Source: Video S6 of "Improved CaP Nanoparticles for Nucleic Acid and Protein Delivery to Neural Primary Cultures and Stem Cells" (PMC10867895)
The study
The authors develop "teleofection", a two-step way of making calcium phosphate nanoparticles, and test it for transfecting primary rodent cortical neurons, neural stem cells and cell lines.

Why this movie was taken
It belongs to a set of live recordings of single spines and axon structures in transfected neurons. It shows a dendritic spine of a living cultured primary neuron (rat or mouse; not stated for this movie) expressing GFP, which fills the cell and outlines its shape; shown here in greyscale, bright = GFP. No gene knockdown is mentioned. The spine type is unsure: the caption for this file says thin, but the supplement's numbering makes Video S6 a branched spine. Confocal z-sections, 63x oil objective, at 25 or 65 days in vitro, one image every 2 min. The methods give 10 h recordings, but the file has 140 frames, so the span shown is unsure. Single panel; acquisition pixel size 0.066 µm, but whether the movie keeps it is not stated; no scale bar or clock seen.

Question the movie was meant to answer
What, if anything, happens to the shape and position of a GFP-outlined spine over long-term recording after transfection?

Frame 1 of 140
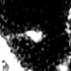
A dendrite of a transfected neuron holds a spine out into the culture, the kind of protrusion that normally carries the receiving side of an excitatory synapse. Soluble GFP fills the cytoplasm, so its signal reports how much cell volume lies at each point: the thick shaft saturates, the spine head is nearly as bright, and the neck between them is only a faint, broken strand, as expected for a tube near or below the resolution limit. The gaps therefore probably do not mean the head is detached.

The head is wide and lopsided, with a lobe toward the neck and a blunt corner on the far side separated by a shallow notch. That fits a mushroom-like or early branched head better than a simple thin spine, though one frame cannot settle it. In other work, branched actin filaments push the head membrane outward and turn over within minutes, while the postsynaptic density and adhesion to an axon hold the head in place. GFP labels neither actin nor synaptic proteins, and any unlabelled partner axon is invisible here; the bright processes on the opposite side do not visibly touch the head.

Imaging every 2 min will test whether this transfected neuron keeps the spine, reshapes it or withdraws it.

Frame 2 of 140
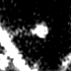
The spine stays out on its dendrite while its head shows a different outline 2 min later. The two lobes now read as one rounder mass: the notch on the far side has gone, the lobe toward the neck is a short stub, and a dimmer peak rises from the outer margin. The head's edge changes more than the edge of the shaft or of a neighbouring process, but those structures flicker too, so one pair of images cannot show that the head remodelled. In other work on cultured neurons at low synaptic activity, actin-labelled head size varied by only about 64 nm over 12 min (PMC3022016), much less than losing a whole lobe. Actin turnover may contribute, but noise, tilt or a focus change would alter the outline in the same way.

The head has not clearly travelled: the shaft and neighbouring processes moved with it, so most of the displacement is shared by the field, and the head-to-shaft gap is nearly unchanged. The neck remains a faint, broken strand, with no sign of retraction. The rounder outline does not yet count for or against a branched head.

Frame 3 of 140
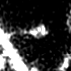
The spine keeps its reach while its head looks lower and wedge-shaped, tapering into the neck, 2 min after looking round. The lobe facing the dendrite is broad again, the outer-margin peak has largely gone, and a small bump sits on the far tip. Neither the notch nor the rounded form has lasted beyond one image, so none of these features can yet be treated as part of the spine's anatomy.

The head holds about a fifth less GFP signal, with dim patches on its underside while the shaft stays saturated. The head may be thinner there, or tilted partly out of focus; an organelle excluding GFP is possible but less likely to appear so suddenly, and grain of the same size could also make the patches.

Along the neck, a brighter bead lies beside the head and a short stub projects from the shaft, which supports a continuous cytoplasmic link. The neck's total signal has not risen as the head's fell, so nothing shows cytoplasm passing from head to neck. The spine shows no clear withdrawal.

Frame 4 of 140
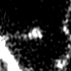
The spine looks smaller and dimmer as a whole, head and neck together, while staying attached to its dendrite. The head's GFP signal falls and splits into a small lobe at the neck junction, a rounded central mass and an oblique strip along the far side, and the neck also drops to its faintest so far. A head contracting by local actin loss would not by itself dim the neck, so the simplest reading is that the spine has tilted or slipped slightly out of the imaged depth. A smaller true change in head form could be hidden within that.

The narrow dim clefts match the grainy texture elsewhere, so they do not establish divisions of the head or branching. The dim patch on the underside has not persisted in place, which further weakens the organelle explanation.

The neck still shows as a chain of faint beads reaching the shaft, consistent with a continuous thin tube. Shaft, head and neighbouring processes moved broadly together, so there is no clear withdrawal.

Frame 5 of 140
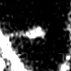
The spine regains signal along its whole length within 2 min, neck as well as head, so the dim, three-part head of the last image was probably a passing loss of focus rather than a contraction. The head again reads as one broad mass reaching toward the dendrite, with a raised outer shoulder and a blunt far tip, and the clefts have closed to faint traces. The wedge, peak, notch and clefts have each lasted only one image, so none marks a stable branch.

The neck now carries about twice its last signal, with brighter beads beside the shaft and a tapered join to the head, strengthening the case for continuous cytoplasm. Super-resolution work found neck width to be the steadiest dimension of a spine over minutes (PMC3022016), so a doubling here more likely reflects focus and noise than a widened neck. The far tip lies about as far from the shaft as before, so the shorter dim stretch of neck is not retraction.

A tiny bright nub on the shaft is too brief to call a new protrusion.

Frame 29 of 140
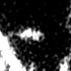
The neuron has kept this spine for about 56 min, with no net withdrawal: averaged over the recording so far, its tip lies at nearly the same reach from the shaft, and its head keeps the same mean size as at the start. The outlines of single images differ a great deal, but averaging a few neighbouring images gives a single teardrop head on an unbroken neck, so attachment and general form outlast any particular outline.

One change does carry across several images: the head's base now extends farther toward the dendrite, giving the present elongated form with a solid lobe near the neck and a broken outer part. This could be cytoplasm filling the neck's outer end as the head remodels, or a slight tilt.

The neck's cytoplasmic continuity is much better supported: 2 min ago it carried an almost unbroken GFP strand from near the shaft into the head, though it has since faded near the shaft again.

The head also showed two outer prongs 2 min ago and now a dim hollow bounded by a thin rim. A concave head face would fit, and cup-like heads are known in other cultured neurons (PMC3022016), but prongs and hollow each occupy one image and the hollow is close to grain size, so neither is evidence for a branched spine.

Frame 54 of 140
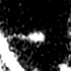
The neuron still holds the spine at about 106 min, its mean tip position unchanged over 50 min, so the synaptic outpost has neither withdrawn nor clearly extended. The base of the head no longer reaches as far toward the dendrite as it did near 56 min, so GFP is concentrated in a compact outer head, nearly square in this image, joined to the shaft by a longer, beaded neck. Head outlines between images, from lobed mass to flat spindle to block, are too changeable to read as separate events.

The neck was less steady. Signal along it rose about 10 min ago, formed a sizeable swelling midway 8 min ago, fell to a bead within 2 min and then faded, before the present chain of beads. That swelling is the strongest neck signal of the recording so far, roughly twice the usual level, while the head did not shrink. Cargo or cytoplasm passing through the neck would fit; a brief focus change or an object crossing beneath would too, and one episode cannot decide.

The rimmed hollow and prongs did not last, so they do not support a branch. A faint looped strand under the head cannot be separated from noise.

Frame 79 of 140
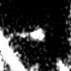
The neuron still holds the spine at about 156 min, and the arrangement seen 50 min ago has lasted: one compact outer head on a distinct beaded neck, with similar shaft-to-tip reach and no sustained enlargement or withdrawal. Single images show a winged spindle, a small angular block, a slanted bar, a broad oval and now a wedge, but a few images averaged together give the same smooth oval head each time. A maintained head held at a steady position, perhaps by a synaptic partner, explains that constancy. The changing corners need not be membrane movement, since they barely carry over from one image to the next; any fast actin-driven change here is mixed with noise and focus.

The neck faded to a faint strand 6 min ago and has returned as bright beads. Its fading came with a compact head rather than a swollen one, so there is no sign of cytoplasm moving between neck and head; a thin neck drifting through focus is the simpler explanation. The faint strand beneath the head has no continuous history, so neither it nor the head's passing corners establishes a stable branch.

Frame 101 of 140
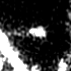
The neuron still holds the spine at about 200 min, its far tip about as far from the shaft as 44 min earlier, so the outpost neither grows nor retracts. The head is, if anything, at its fuller end: its average size over the last 8 min is slightly above the level of the previous measured stretch. Within that, single images run from a slanted head notched underneath to a compact knob, a long spindle, a large rounded mass and now a two-lobed block. Each form lasts one image, so the return of a notch does not show progress toward a branch. A maintained head with small actin-driven fluctuations, seen through noise and slight tilt, would give this picture.

The neck persists as faint beads. It brightened beside the compact head and dimmed as the head spread, yet in the last step the head lost signal while the neck stayed level, so there is no consistent cytoplasmic exchange between them.

The neighbouring shaft shows small bumps, but none keeps its place between images, giving no evidence of a new spine or filopodium.

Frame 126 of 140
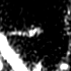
The neuron still holds this spine at about 250 min, but its head has become leaner, and this is the first change in head size that lasts. From about 206 min onward most images show a slimmer head with dim outer parts, and over the last 8 min its visible area averages about half that of the full head around 200 min. The bright outline also ends slightly nearer the shaft, partly because the outer part of the head has dimmed, so true withdrawal is not established.

The loss is local to the head. The shaft keeps its width, a neighbouring process keeps most of its signal, and the neck on average holds as much GFP as 50 min ago, although this image happens to show it as a nearly continuous strand of beads. General bleaching or a field-wide focus loss would not spare them. The head has therefore probably lost volume, as happens in other work when its actin network shrinks, although a slow tilt carrying only the head out of the imaged depth could look much the same. The neck has not filled in step, so there is no sign that the missing cytoplasm is stored there.

The cleft beside the dim outer flap and the small bead above the head are new in this image, so neither establishes a branch.

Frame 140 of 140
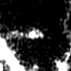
The neuron ends the recording, at about 278 min, with the spine still attached and its tip back near its usual reach. The head has recovered only in part. It looked rounder and saturated 8 min ago, then became a stretched mass, a two-tipped block and a slanted spindle, and is now a round core with small outer lobes; averaged over these last images it is larger than at 250 min but still about a fifth to a quarter smaller than in the first hour. The lean phase was therefore not a passing flicker, and the spine ends with a reduced head rather than simply fluctuating around a maintained size. Loss of actin-supported volume is a probable cause; a lasting tilt of the head remains possible.

The neck has not thinned with it. After a dim image 8 min ago it carried more signal than its average over the recording, in patches and beads. Head and neck signals still do not mirror each other from image to image, so they do not show exchange.

The outer lobes have no lasting identity, so the spine is persistent but not demonstrably branched. The bright bump on the shaft flickers too much to call a new spine. Long-term attachment suggests a stable anchor, perhaps a synapse, which GFP cannot reveal.

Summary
The neuron keeps one spine attached to its dendrite throughout the recording, about 278 min at the stated 2 min interval. Cytoplasmic GFP outlines a thick shaft, a thin neck and a head, the part that usually carries the receiving side of an excitatory synapse. Averaging neighbouring images shows a single teardrop or oval head on an unbroken neck at every stage. Single images look lobed, wedge-shaped, pronged or hollow, but these outlines barely carry over to the next image, so most are not separable from noise, tilt and focus.

Slower changes do carry over. The head's base extends toward the dendrite around 52 to 64 min and later recedes. From about 206 min the head becomes leaner: its visible area falls by about a quarter from its average before then, is lowest near 250 min and recovers only in part by the end. The shaft and neck keep their signal and a neighbouring process keeps most of its own.

The whole field swings to and fro roughly every 7 min. Other recordings of the set swing at the same moments, so this is stage or sample movement, not spine motility; it also makes the jumping shaft edge in the kymograph.

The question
The movie answers partly. The spine's position on its dendrite is stable, with no lasting extension, withdrawal or loss. Its head shrinks late, probably by losing volume, although a tilt of the head alone is not excluded. Rapid reshaping within 2 min is not demonstrated: head outlines retain almost no memory between images. Real changes faster than 2 min could hide there. In other cultured neurons, head size varied by about 64 nm over 12 min at low synaptic activity (PMC3022016). No stable branch appears; a long neck with a distinct head is the persistent form, but thin and mushroom types cannot be separated without a scale. One spine without an untransfected control cannot show whether transfection affects its behaviour.

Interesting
First, the head loses about a quarter of its visible area after about 206 min while its neck keeps its signal. This could be actin loss and synaptic weakening, phototoxic stress, or a slow tilt. I am confident that the signal falls and unsure of the cause. Image whole volumes with PSD-95 and actin labels, and repeat with sparser illumination; true shrinkage should persist in the summed volume.

Second, a midway neck swelling appears at 98 min, about twice the usual neck signal, after a smaller rise beginning around 94 min, and is gone by 102 min. The head does not shrink as it forms. Moving cargo, a transient neck widening or a focus change could explain it; confidence is low. Faster STED imaging of neck width with an endosome or ER label would separate these.

Third, the head shows two prongs and then a rimmed hollow at 54 and 56 min. Cup-like heads around a presynaptic bouton are suggested in other cultured neurons (PMC3022016), but each form lasts one image here, so confidence is very low. A presynaptic label and super-resolved volumes would show whether a bouton sits in a concave head.

